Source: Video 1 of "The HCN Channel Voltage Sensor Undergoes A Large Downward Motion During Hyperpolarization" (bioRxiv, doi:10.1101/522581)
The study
The authors put a small fluorescent amino acid, L-Anap, at chosen positions in the S4 voltage-sensor helix of the sea urchin HCN channel (spHCN), express the channels in Xenopus oocytes, and record fluorescence and current from excised inside-out membrane patches while controlling voltage (patch-clamp fluorometry).

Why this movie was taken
It is an example recording for one labelled site, S346Anap, with 1 mM cAMP in the bath. Anap is sensitive to its local environment; the cyan signal is taken to be Anap fluorescence (the channel also carries YFP). Single panel, wide-field, 60x objective. Holding potential is 0 mV; a bar at upper left marks three one-second pulses to -100 mV, separated by one-second intervals at 0 mV. Methods give 200 ms exposures; no clock is printed and the frame interval is not stated for this movie. Scale bar (lower left) 15 µm. The frames carry no labels naming the patch or pipette.

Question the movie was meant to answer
Does the fluorescence depend on membrane voltage, and if so where in the image, in which direction and how reproducibly?

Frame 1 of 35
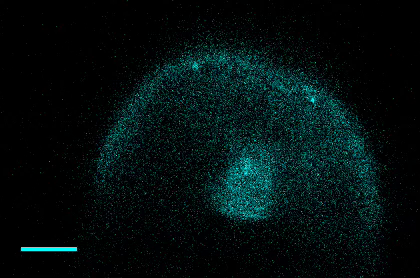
The preparation is oocyte membrane carrying spHCN channels, pulled off the cell so that its cytoplasmic face meets the bath and cAMP can reach the channels' C-terminal binding domains. Each channel is a tetramer with four S4 helices whose positive charges sense voltage. From other work, HCN channels open on hyperpolarization, as S4 moves toward the cytoplasm, and in spHCN cAMP prevents the inactivation that would otherwise follow. Anap at position 346 rides on S4, so steps to -100 mV ask whether its surroundings change as the helix moves.

No pulse bar is present, so the clamped membrane is at 0 mV, where S4 should be in its outward, resting position and the pores mostly closed, even with cAMP bound. Anap already fluoresces in two places: a compact patch of signal roughly 15 µm across, and a fainter, dome-like rim about 75 µm wide. The compact region is probably the patch in the pipette tip, and the rim probably extra oocyte membrane around it, perhaps outside voltage control; nothing here confirms either. If so, the rim could serve as a built-in control. Some of the glow may also be autofluorescence or unincorporated Anap. This frame supplies only the baseline: voltage dependence cannot be judged yet.

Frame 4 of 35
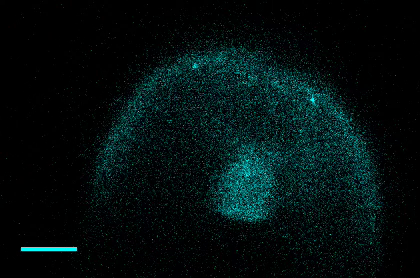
The channels appear to be holding steady at 0 mV: no pulse bar has come on, and Anap fluorescence in both the compact region and the surrounding rim varies only by the grain expected from so few photons per exposure. With no voltage change to pull on its charges, the S4 population should stay at its resting equilibrium. Individual helices may still fluctuate, but a signal averaged over many channels would hide that.

The steadiness also bears on what comes next. Anap shows no obvious bleaching over these four exposures, and the membrane holds its position, with the two small bright spots on the rim (probably clumps of membrane or fluorophore) staying in place. A change that begins with the pulse and exceeds this flicker would therefore be hard to blame on bleaching or drift. Stability at a single voltage says nothing yet about voltage dependence, nor about which region is under clamp.

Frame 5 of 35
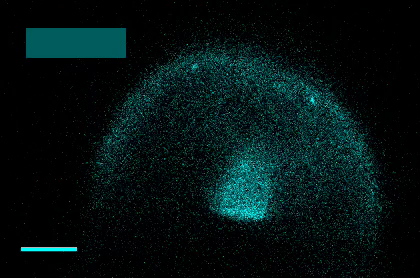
The clamp has just stepped to -100 mV, as the pulse bar shows, and Anap in the compact region is already about 23% brighter, while the surrounding rim stays about the same. The rise is steepest along the lower edge, the end facing away from the rim's crown, where it exceeds 50%, and it fades to about 5% at the opposite end. This supports the earlier guess that the compact region is the clamped patch and the rim is membrane that does not feel the command voltage. The unchanged rim also argues against a lamp or exposure change.

The field now pulls S4's positive charges toward the cytoplasm, so the likeliest cause is that the helix carries Anap into surroundings where it emits more strongly. Escape from a quenching neighbour is one possibility, since in Hv1 aromatic residues can quench S4 Anap (PMC9925047). A change in polarity is another. Brightness alone cannot say which, or how far S4 moved. The patch outline holds its place, so nothing here points to membrane bending. One frame cannot establish reproducibility; a reversal at 0 mV and a repeat at the next pulse would be the test.

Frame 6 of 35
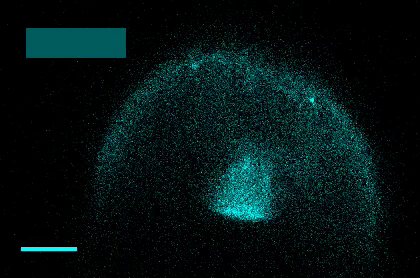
With -100 mV still applied, the S4 population is probably held in its inward, activated position, because Anap in the patch stays bright and brightens further, to about 35% above rest overall and about 80% along the lower edge. The previous exposure had reached only about two-thirds of this level. It may have caught only part of the voltage step, or some helices may still have been moving; at 200 ms per exposure this onset alone cannot say which.

The patch seems to spread at its base, but its edges stay put once its greater brightness is allowed for: a brighter body simply carries its faint margin further. Membrane bending or sliding that gathered channels into the lower edge is therefore unlikely to explain the gain. The rim does not brighten with the patch, so it still serves as a local control. Reversal at 0 mV remains the test.

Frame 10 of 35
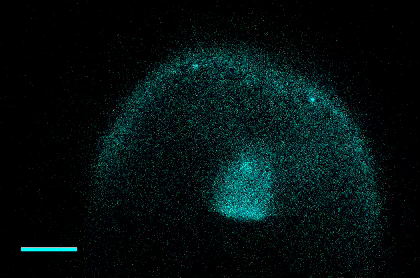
S4 is probably returning outward to its resting position, because the pulse bar is gone and Anap in the patch dims in this first exposure back at 0 mV, most clearly along the lower edge. The rim stays about as bright as before, so the loss is again local to the patch.

Through the rest of the pulse, Anap held a roughly steady plateau, as expected if the S4 population quickly reached a new equilibrium and stayed there. The bar lasted five frames, so frames are about 200 ms apart. About half of the pulse's gain is lost in this exposure, so the return has begun promptly but is not complete. Such a prompt reversal argues against bleaching or slow drift, neither of which would recover on command.

The patch's edges stay where they were while it dims, so voltage-driven bending of the membrane finds no support. One reversible cycle supports voltage dependence; the second pulse will test reproducibility.

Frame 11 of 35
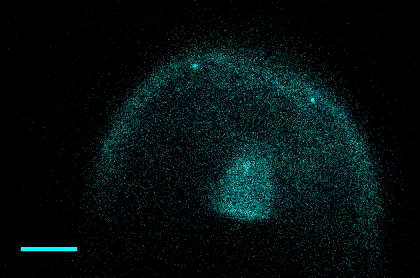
The S4 population probably finishes most of its outward settling over this second exposure at 0 mV, because Anap in the patch falls to within a few percent of its resting level, mainly by dimming along its lower edge, while the rim and its bright spots stay about as they were.

The partial first frame resembles the one at pulse onset, so both exposures probably straddled the voltage step. Straddling may not be the whole story. If the pulse lasted exactly five exposures, the fraction gained in the first exposure under the bar and the fraction left in the first exposure after it should add up to one. They were about two-thirds and one-half. That excess suggests that the outward return lags the inward movement by some tens of milliseconds, though one cycle and an unstated frame interval make this tentative.

The patch outline does not change during this extra dimming, which favours a change in Anap's surroundings over membrane bending.

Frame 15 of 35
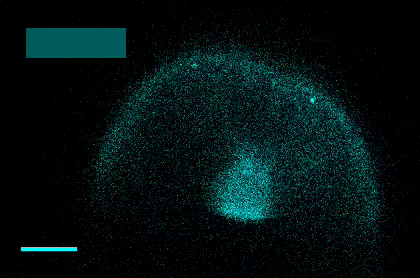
The second step to -100 mV is probably pulling S4 inward again, because Anap in the patch brightens in the first exposure under the bar, again most strongly along the lower edge. During the preceding exposures at 0 mV the patch signal had stayed low and level, so the sensors had apparently settled at rest, with no sign of a slow return lasting beyond the first exposures. The rim does not brighten with the patch. One of its bright spots fades, but that began before the step, so voltage is not the cause.

The same direction, place and promptness in two pulses makes chance flicker or drift unlikely. The patch keeps nearly the outline it had at rest while brightening, which weakens membrane bending as the main explanation and favours a change in Anap's surroundings, though subtle refocusing remains possible. Whether the signal reaches the same plateau as before needs the rest of the pulse.

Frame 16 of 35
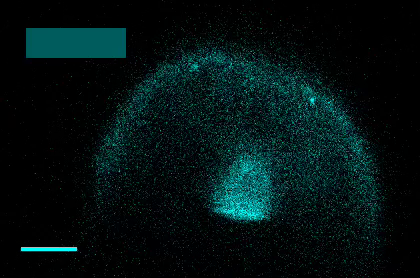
The S4 population has probably now reached its inward position for a whole exposure, because Anap in the patch brightens further under the maintained -100 mV, chiefly along the lower edge. The first pulse gave the same sequence, about two-thirds of the rise and then the rest, as expected if the first exposure again straddled the step, though a slow component of S4 movement is not excluded.

The level is lower than at the same point in the first pulse: the gain over rest is about 25% across the patch, against about 35% before. Some responsive Anap may have bleached, or fewer sensors may be completing the movement; the movie cannot yet say which.

The base looks flared again, but only because the patch is brighter; its edges have not moved. The rim shows no matching gain, so the response stays local. The lower edge may respond most because free, fully clamped membrane lies there, seen partly edge-on, but this is a guess.

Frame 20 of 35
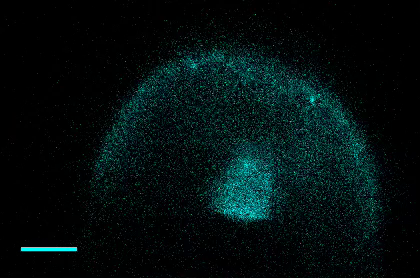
The S4 population is probably moving outward again now that the clamp is back at 0 mV. Anap in the patch loses about half of its gain in this first exposure after the pulse, and the lower edge loses much of its bright band. During the rest of the pulse the patch stayed near a plateau, with no progressive rise or fall beyond the grain. This suggests the sensors held their activated equilibrium for the whole second, although Anap on S4 does not show whether the pores stayed open.

Anap has now brightened at -100 mV and dimmed at 0 mV in two cycles, so the response is reversible and repeats in direction and place. It does not fully repeat in size: the second plateau stood about 24% above rest, against about 35% in the first. The rim shows no matching loss in this exposure, and the patch keeps its edges in place while dimming, so the change is local and does not need membrane bending. As at the first return, this exposure probably straddles the step; the next should show whether dimming is complete.

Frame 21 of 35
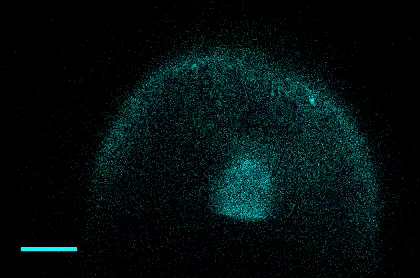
The S4 population has probably nearly finished moving outward: in this second exposure at 0 mV, Anap in the patch dims almost to its resting level, and only a trace of the bright band, perhaps a tenth of its gain, is left at the lower edge. The rim's brightest spot stays in place and the rim changes far less than the patch, so this loss too is mainly local.

Pulses and gaps each last five frames, so every voltage step falls at about the same point in an exposure and a straddled exposure recurs in each cycle. The sizes of the partial frames still carry information. In both cycles the first exposure under the bar reached about two-thirds of the plateau, yet the first one after it kept about half of the gain. For a pulse of exactly five exposures, straddling alone would leave about a third. The sensors therefore probably return somewhat more slowly than they move inward, by some tens of milliseconds, though faster sampling is needed to be sure.

The patch keeps the same outline while it dims, which fits a change in Anap's surroundings as S4 moves.

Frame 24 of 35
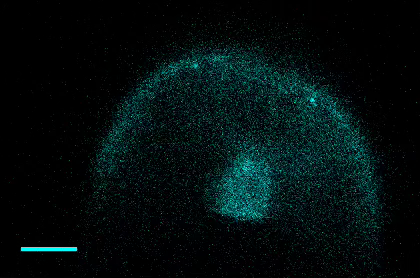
The S4 population appears to be resting outward again at 0 mV. Anap across the patch stays near its low level through these exposures, and the lower edge forms no new bright band; it fades only slightly more. Any slow component of sensor return lasting beyond the first two exposures must therefore be small, and the slight fade may include bleaching. Steady fluorescence does not show whether every pore has closed, since Anap on S4 reports the sensor rather than the gate.

The rim has lost about 6% of its starting brightness, gradually and without regard to the pulses, so some bleaching is now evident. Its bright spots fluctuate from exposure to exposure with no voltage change, so they say nothing about focus shifts tied to the pulses. The patch starts the third pulse from nearly its original level, which makes that pulse a fair test of reproducibility.

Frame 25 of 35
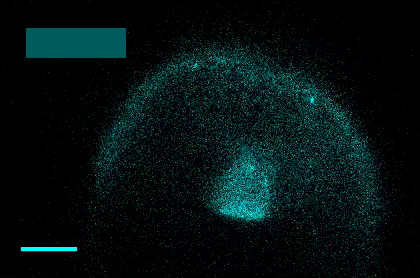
The third step to -100 mV is probably driving S4 inward once more. Anap brightens in the first exposure under the bar, by about a fifth across the patch and by about half along its lower edge, after a low baseline. Rim brightness does not rise with it. All three pulses have now given a rise in the same direction and place, so the Anap signal follows the command voltage reproducibly.

Reproducible direction does not mean equal size: the second plateau was already lower than the first, so responsive Anap may be bleaching or some sensors may be failing to complete the movement. The fuller exposures to come will show whether this continues.

The patch seems to taper and flare, but its edges keep their place once its brightness is allowed for, and the lower edge itself has not moved. A change in Anap's surroundings therefore remains the likeliest cause, with no visible contribution from bending or refocusing.

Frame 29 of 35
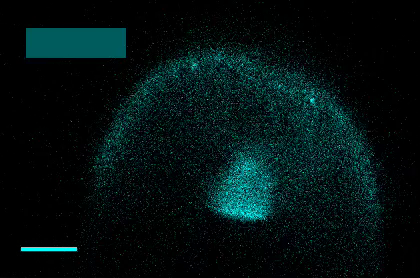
The S4 population is probably being held inward through the rest of the third pulse. Anap in the patch gains a little more after the first exposure at -100 mV, then stays at a plateau through this fifth and last exposure under the bar, while the rim does not follow. The early gain repeats the partial-then-fuller rise of the first two pulses. With no clear sag afterward, the sensors appear to hold their new equilibrium. The plateau does not reveal whether the pores stay open, although cAMP would be expected to limit inactivation (PMC8121817).

The plateau is smaller each time: about 35%, 24% and now 22% above rest across the patch, and about 83%, 64% and 54% at the lower edge. The rim has lost only about 7% since the start, so bleaching at the rim's rate does not account for all of this. Anap in well-clamped membrane may bleach faster, or some channels may no longer complete the movement. The patch keeps its outline throughout, so bending is not needed to explain either the response or its decline. The return to 0 mV should again reverse it.

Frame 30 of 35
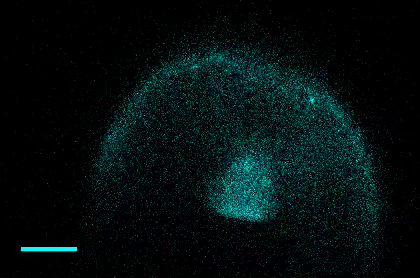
The S4 population is probably swinging outward for the third time. With the clamp back at 0 mV, Anap dims through the body of the patch and along its lower edge in this first exposure, while the rim changes little. All three pulses have now produced a rise at -100 mV and the start of a fall on return, in the same place, so the sensors still respond reversibly, although the third response was the smallest.

A faint bright band remains at the lower edge, and nearly half of the pulse's gain is still present, much as in the first exposure after the earlier pulses. The step probably fell within this exposure. Because the first exposure under each bar caught two-thirds or more of the rise, a straddle alone should leave a third or less, so some helices are probably still returning.

The patch keeps its outline while dimming, as it did while brightening, which favours a change in Anap's surroundings over bending.

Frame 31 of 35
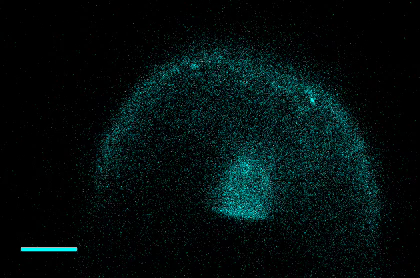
The S4 population is probably still completing its outward movement. In this second exposure at 0 mV, Anap in the patch dims further, but roughly a fifth of the pulse's gain may still remain, and a weak bright band lingers at the lower edge. The rim falls far less. After the two earlier pulses the patch as a whole was back within a few percent of rest by this point, so this return looks slower, though the response is now smaller and the grain counts for more.

A slower tail could mean that sensors which have been activated repeatedly return more reluctantly. It could also mean that the step fell slightly later relative to the exposure, although that would not by itself leave signal in a second whole exposure. One cycle cannot decide.

The patch's edges do not measurably move as it dims. The consistent local reversal still favours a change in Anap's surroundings as S4 moves. A level baseline in the remaining frames would show that the sensors have settled.

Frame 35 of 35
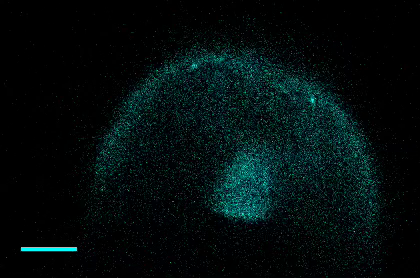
The S4 population has apparently settled in its outward, resting position. Anap at the lower edge took one more exposure to lose its last clear excess, so this return spanned three exposures, and from then on the patch stayed low with no new bright band.

Anap did not end where it began. The resting patch is about 7% dimmer than at the start and the rim about 12% dimmer, a gradual loss that ignores the pulses and is probably bleaching. The voltage response shrank more, from about 35% to 22% above rest, so either the responding Anap bleached faster or fewer sensors completed the movement. The rim's fine texture still varies without a voltage change, and the patch kept its outline at both voltages.

Across three cycles, Anap brightened at -100 mV and dimmed at 0 mV, only in the probable clamped patch. That fits inward S4 movement changing the surroundings of site 346. Brightness alone cannot identify the cause (polarity or quenching), measure the displacement or show pore opening; spectra, currents and a voltage-insensitive label would help.

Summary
SpHCN channels carry Anap on S4, the helix whose positive charges sense voltage. From other work, hyperpolarization drives S4 toward the cytoplasm, by about 10 Å in spHCN, and opens the pore when cAMP is bound (PMC8121817). Five frames span each one-second pulse, so times below assume 200 ms per frame.

At 0 mV (0–0.8 s), Anap glowed steadily in a compact region, probably the patch, and in a surrounding rim, probably membrane outside voltage control. During the pulses to -100 mV (about 0.8–1.8, 2.8–3.8 and 4.8–5.8 s), Anap in the patch brightened, most strongly along its lower edge, and held a plateau without clear sag. It dimmed over two to three exposures after each return to 0 mV. The rim did not follow the pulses. The plateau shrank from about 35% to 24% and 22% above rest, and by 6.8 s the resting patch had lost about 7% and the rim about 12%, probably by bleaching.

The likeliest cause is S4 moving inward and back, changing the surroundings of site 346. The patch outline stayed in place at both voltages, so bending or refocusing is an unlikely cause. Pore opening was not observed.

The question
The movie answers clearly that fluorescence depends on voltage. Anap brightens at -100 mV and dims at 0 mV, only in the compact region and most along its lower edge. The rises begin in frames 5, 15 and 25, and the falls in frames 10, 20 and 30, nearly complete by about 11, 21 and 32. Direction and place repeat in all three pulses; size does not, falling by about a third in relative terms. The unresponsive rim argues against lamp changes, and the reversals against bleaching as the cause of the response.

The movie only partly supports the molecular cause. It is one patch at two voltages, without displayed current or spectra, and it cannot identify what changed around Anap. In the companion recording of another S4 site, W355Anap, a patch with the same layout dims at -100 mV, so the sign depends on where Anap sits. Bending or focus would not readily explain that.

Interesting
1. Anap's response is graded along the patch: in the first pulse, about 83% at the lower edge, 50% just behind it and 9% at the far end. Free membrane seen edge-on may lie at the lower edge, while membrane nearer the glass may be less well clamped; unlabelled or unresponsive background toward the far end could also contribute. I am confident of the pattern but not the cause. Mapping fractional change pixel by pixel, with YFP as a channel-density reference and a voltage-insensitive membrane dye, would test this.

2. The return seems slower than the onset. The first exposure under each bar reached about two-thirds or more of the plateau, yet the first exposure after it kept about half of the gain. Straddled exposures alone should make these fractions add up to one, if each pulse lasted exactly five frames. An outward return lagging by some tens of milliseconds would explain the excess. My confidence is moderate to low. Millisecond photometry with varied pulse lengths, with and without cAMP, would decide.

3. The voltage response fell more than the rim bleached, while the resting patch lost little. Responsive Anap may sit on top of a steadier background of autofluorescence, free Anap or unclamped channels, or some channels may have run down. I am confident of the decline but not of its cause. Longer rests in the dark between pulses, currents recorded alongside, and Anap-only and uninjected oocytes would separate these.

